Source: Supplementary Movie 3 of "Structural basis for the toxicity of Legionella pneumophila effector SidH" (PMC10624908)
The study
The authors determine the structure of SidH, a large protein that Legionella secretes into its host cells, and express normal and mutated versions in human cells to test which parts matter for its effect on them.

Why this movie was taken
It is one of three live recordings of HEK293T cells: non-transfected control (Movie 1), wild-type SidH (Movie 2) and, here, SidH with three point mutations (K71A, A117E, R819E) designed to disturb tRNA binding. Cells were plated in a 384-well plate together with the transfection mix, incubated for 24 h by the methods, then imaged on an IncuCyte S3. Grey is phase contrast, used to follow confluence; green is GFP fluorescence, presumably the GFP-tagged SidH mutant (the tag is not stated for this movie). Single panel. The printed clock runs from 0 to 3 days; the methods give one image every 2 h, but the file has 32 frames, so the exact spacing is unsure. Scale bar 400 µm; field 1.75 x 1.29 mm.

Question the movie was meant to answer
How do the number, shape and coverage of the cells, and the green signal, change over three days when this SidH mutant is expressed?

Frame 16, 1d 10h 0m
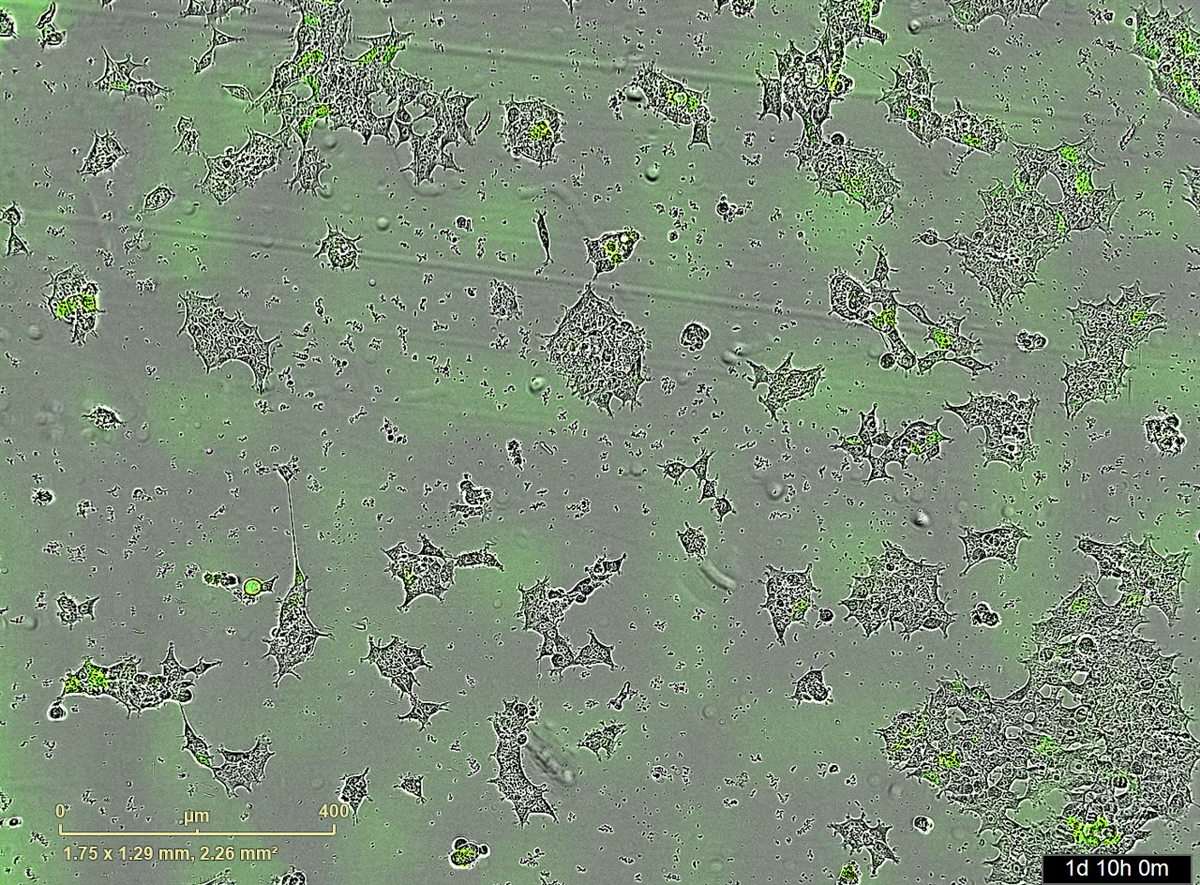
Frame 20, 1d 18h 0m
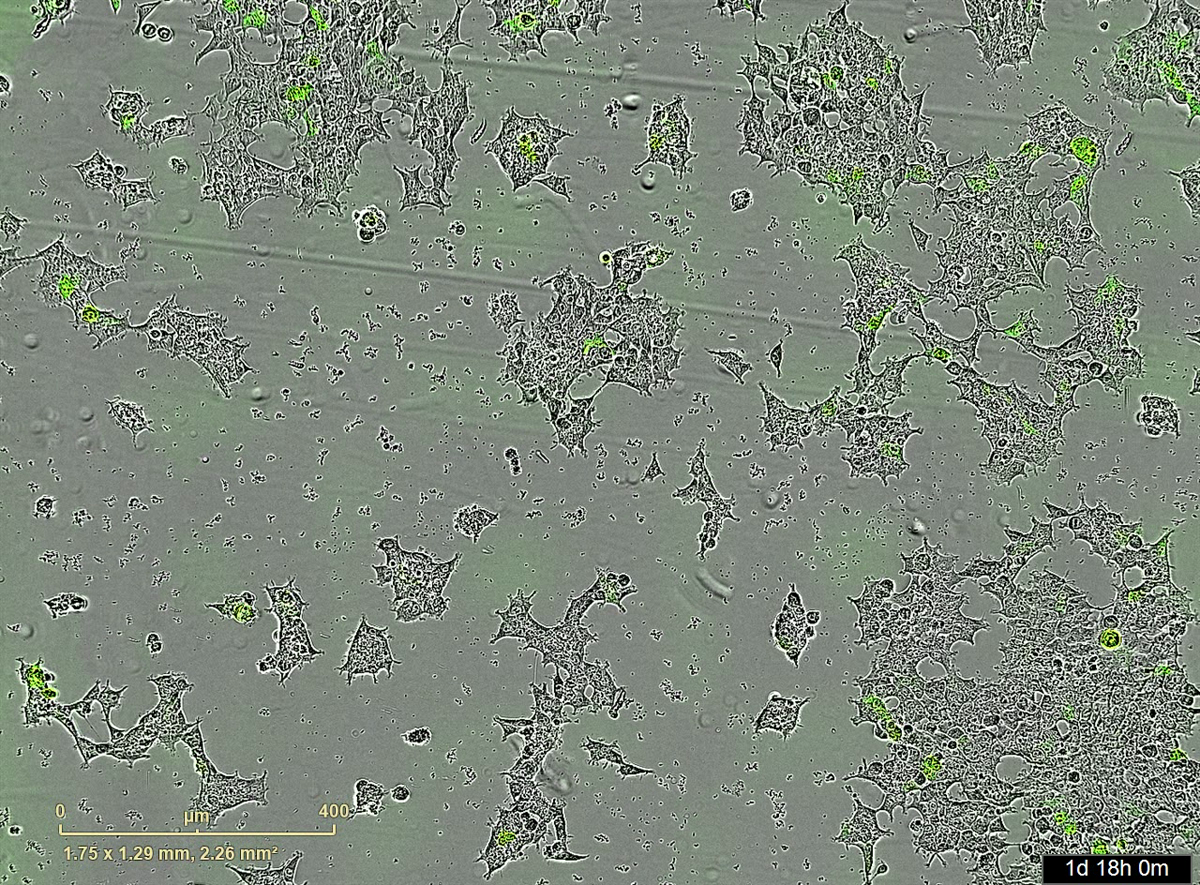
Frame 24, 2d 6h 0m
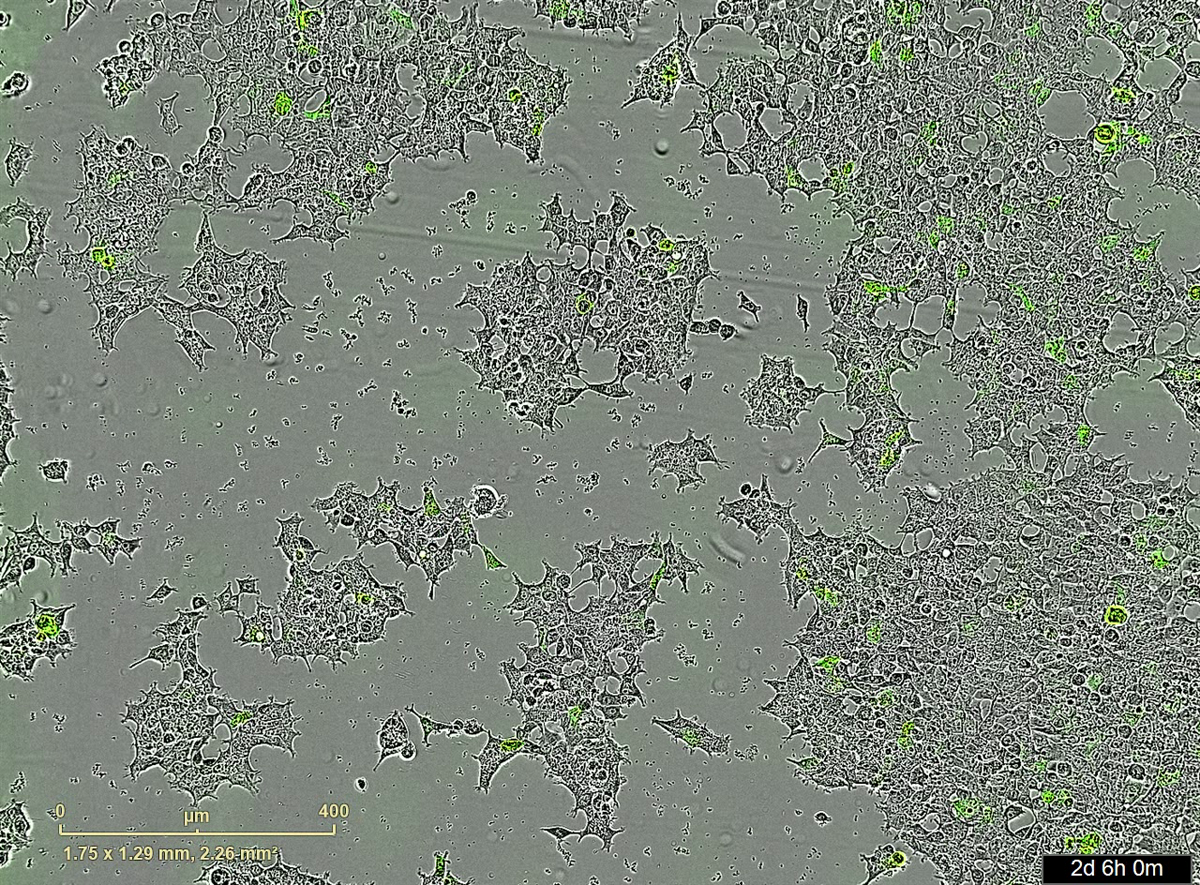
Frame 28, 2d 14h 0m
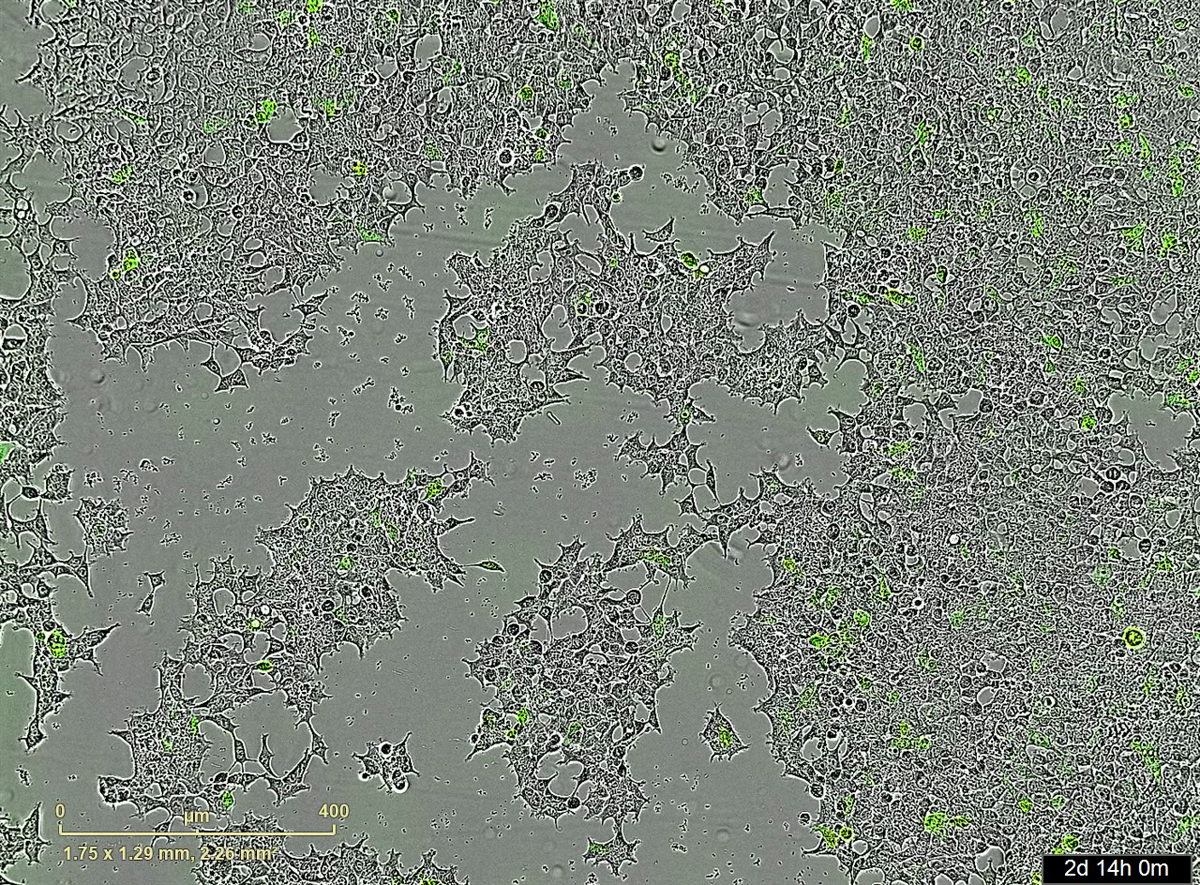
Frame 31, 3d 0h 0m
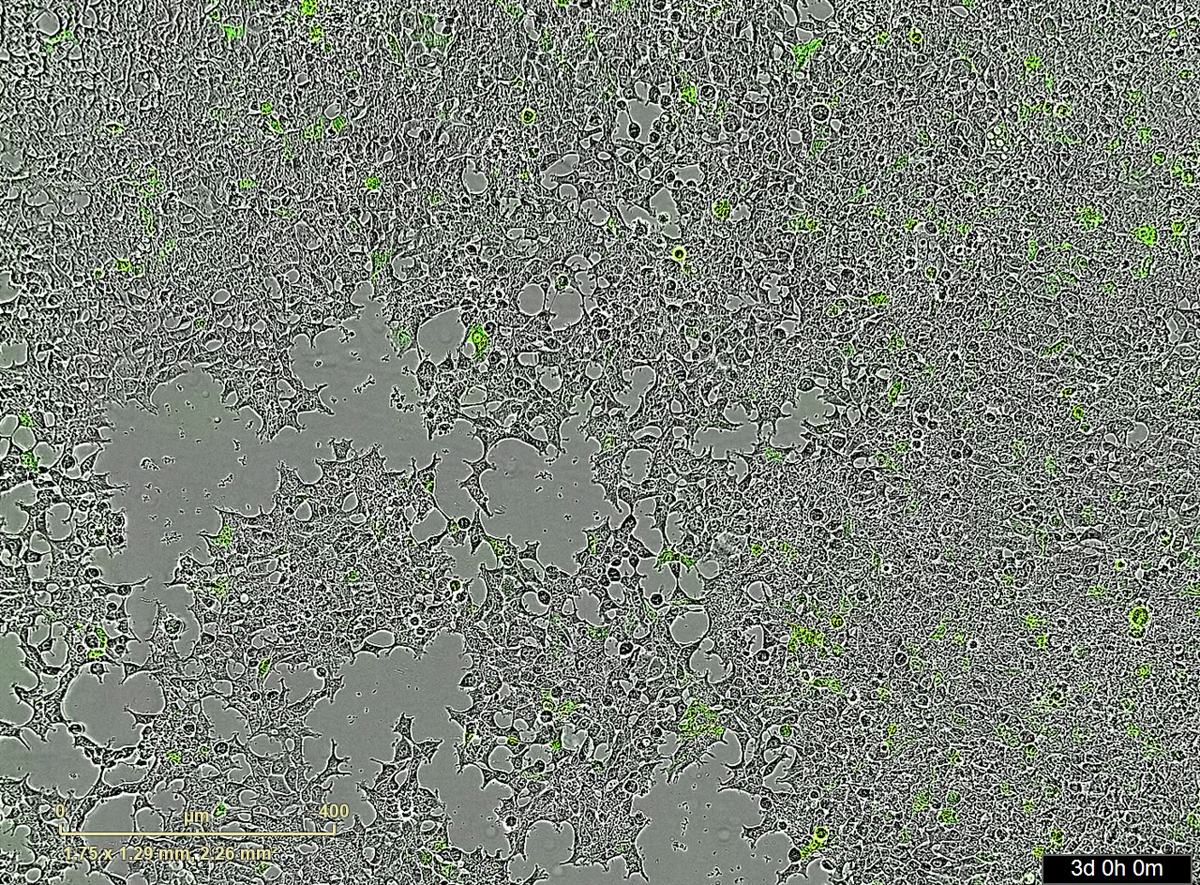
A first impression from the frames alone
A round, undivided expresser holds nearly one position for about 36 h while the sheet grows around it. Seen: from 36 to 72 h a round, bright object, apparently the same cell, stays within a few tens of µm of one spot while the surrounding sheet expands and packs. Established: mitosis normally lasts about an hour, and a loosely attached dead cell usually drifts or loses cytosolic GFP. Inference: keeping its place and its GFP for so long argues against both a loose cell and simple lysis. It fits an arrested or enlarged (perhaps polyploid) cell held by neighbours, or a rounded cell trapped on the sheet. Residual activity of the mutant at high dose is one possible cause.

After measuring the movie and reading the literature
One rounded glowing cell persists 36 hours
In human cells making a disabled bacterial toxin, one large fluorescent cell stays round and bright, with no division seen, for 36 hours, but it moves as much as other fluorescent cells and shorter-lived round ones also occur with the active toxin, so its cause and even whether it is alive remain unknown.

Movie 3 shows HEK293T cells carrying a SidH triple mutant that the authors say largely loses its growth inhibition. The first reader picked one round bright cell in the lower-right sheet. What cannot be tested comes first: no viability or chromatin marker, depth information or GFP-only movie exists here, so cause is inference from one cell.

The cell is real. It is followed in 15 of 15 distinct frames, 17-31, 36 h by the printed clock, and is the only one of 87 round-green tracks to last 24 h or more. Its overlay green neither fades nor halves. No division is seen to frame 28; a small faint body touches it in frames 29-31 and cannot be classified.

Two parts of the account do not hold. Its position is not special: net movement of 51 µm and 5.8 µm/h lie inside the range of 16 long green tracks in the same movie, itself included. And its start is abrupt. The nearby flat green patches in frame 16 are 54 µm or more away, the two brighter persist in frame 17, and neither held enough green to make it. A round non-green cell at the spot would need more than a fourfold rise in 2 h. It may have settled from the medium, so rounding in place is not shown.

Keeping place and GFP does not argue strongly against a loose cell. In the wild-type movie an isolated round cell on bare plastic moved 16 µm net in 22 h and kept its green. Published work finds similar GFP intensity in live and apoptotic cells (PMC6100089). Early lysis is argued against.

Shorter persistent rounding occurs with both proteins: 8 of 87 tracks reach 12 h with the mutant and 5 of 126 with wild type, against 0 of 181 and 1 of 202 in flipped-frame nulls. A stricter threshold had found none in wild type, so the two rates should not be compared. One other mutant cell visibly rounds from a flat expresser for about 8-14 h.

The paper names rounding as the sign of SidH toxicity. Its figure for this experiment, S12D-E, gives 72 h images and mean confluence, not single-cell fates.

I judge a rare intact rounded expresser (45%) barely ahead of a settled dying cell (40%). Arrest and polyploidy are untested. What remains new is a 36 h record of one cell, not a new effect.

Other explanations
1) Detached or dying-but-intact cell that settled on the sheet and stuck: 40%. For: sudden arrival at frame 17 with no adequate local green precursor; a WT round cell on bare plastic kept place and green for 22 h, so neither argues against a loose cell; GFP intensity does not separate live from apoptotic cells (PMC6100089). Against: 36 h without green loss or shrinkage; movement like sheet cells.
2) Mitotic arrest: 5%. For: drug-arrested lines average 12-30 h (PMC3006339). Against: no chromatin marker, cause or exit.
3) Enlarged/polyploid cell: 5%. For: halo ring 29-35 µm in 4 of 6 frames measured vs median 23 µm for non-green round cells. Against: failed in 2 of 6; a raised cell or focus could do this; no DNA measure.
4) Cell-in-cell: 3%. Late stage may exceed 24 h (PMC5624876); no vacuole seen.
5) Different cells in turn, drift or repeated frames: 2%.

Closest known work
PMC10624908 (opened): same cells and movies; reports WT rounding and its population-level rescue. Left as new: the 36 h record of one mutant expresser, without cause. PMC3006339 (opened): rounded arrest averaging 12-30 h, but drug-induced and in other lines. PMC6100089 (opened, passages): GFP intensity similar in live and apoptotic A549 cells. PMC5624876 (opened, passages): inner cells in MCF7/A431 monolayers, late stage >24 h. PMC2996335 (not opened; search listing): LubX regulates SidH by degradation.

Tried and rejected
Phase-only tracking missed the target in 5 of 15 frames and its mirrored null was invalid; replaced by a green detector with four-way flips, then a lower threshold because the WT cell of a check peaks below the first threshold. That overturned my first result of no WT round track >=12 h. Registration inside the sheet failed; the debris/scratch region was used. My first report gave wrong distances for the frame-16 green patches; a check corrects them. Halo sizing failed in 2 of 6 target frames.

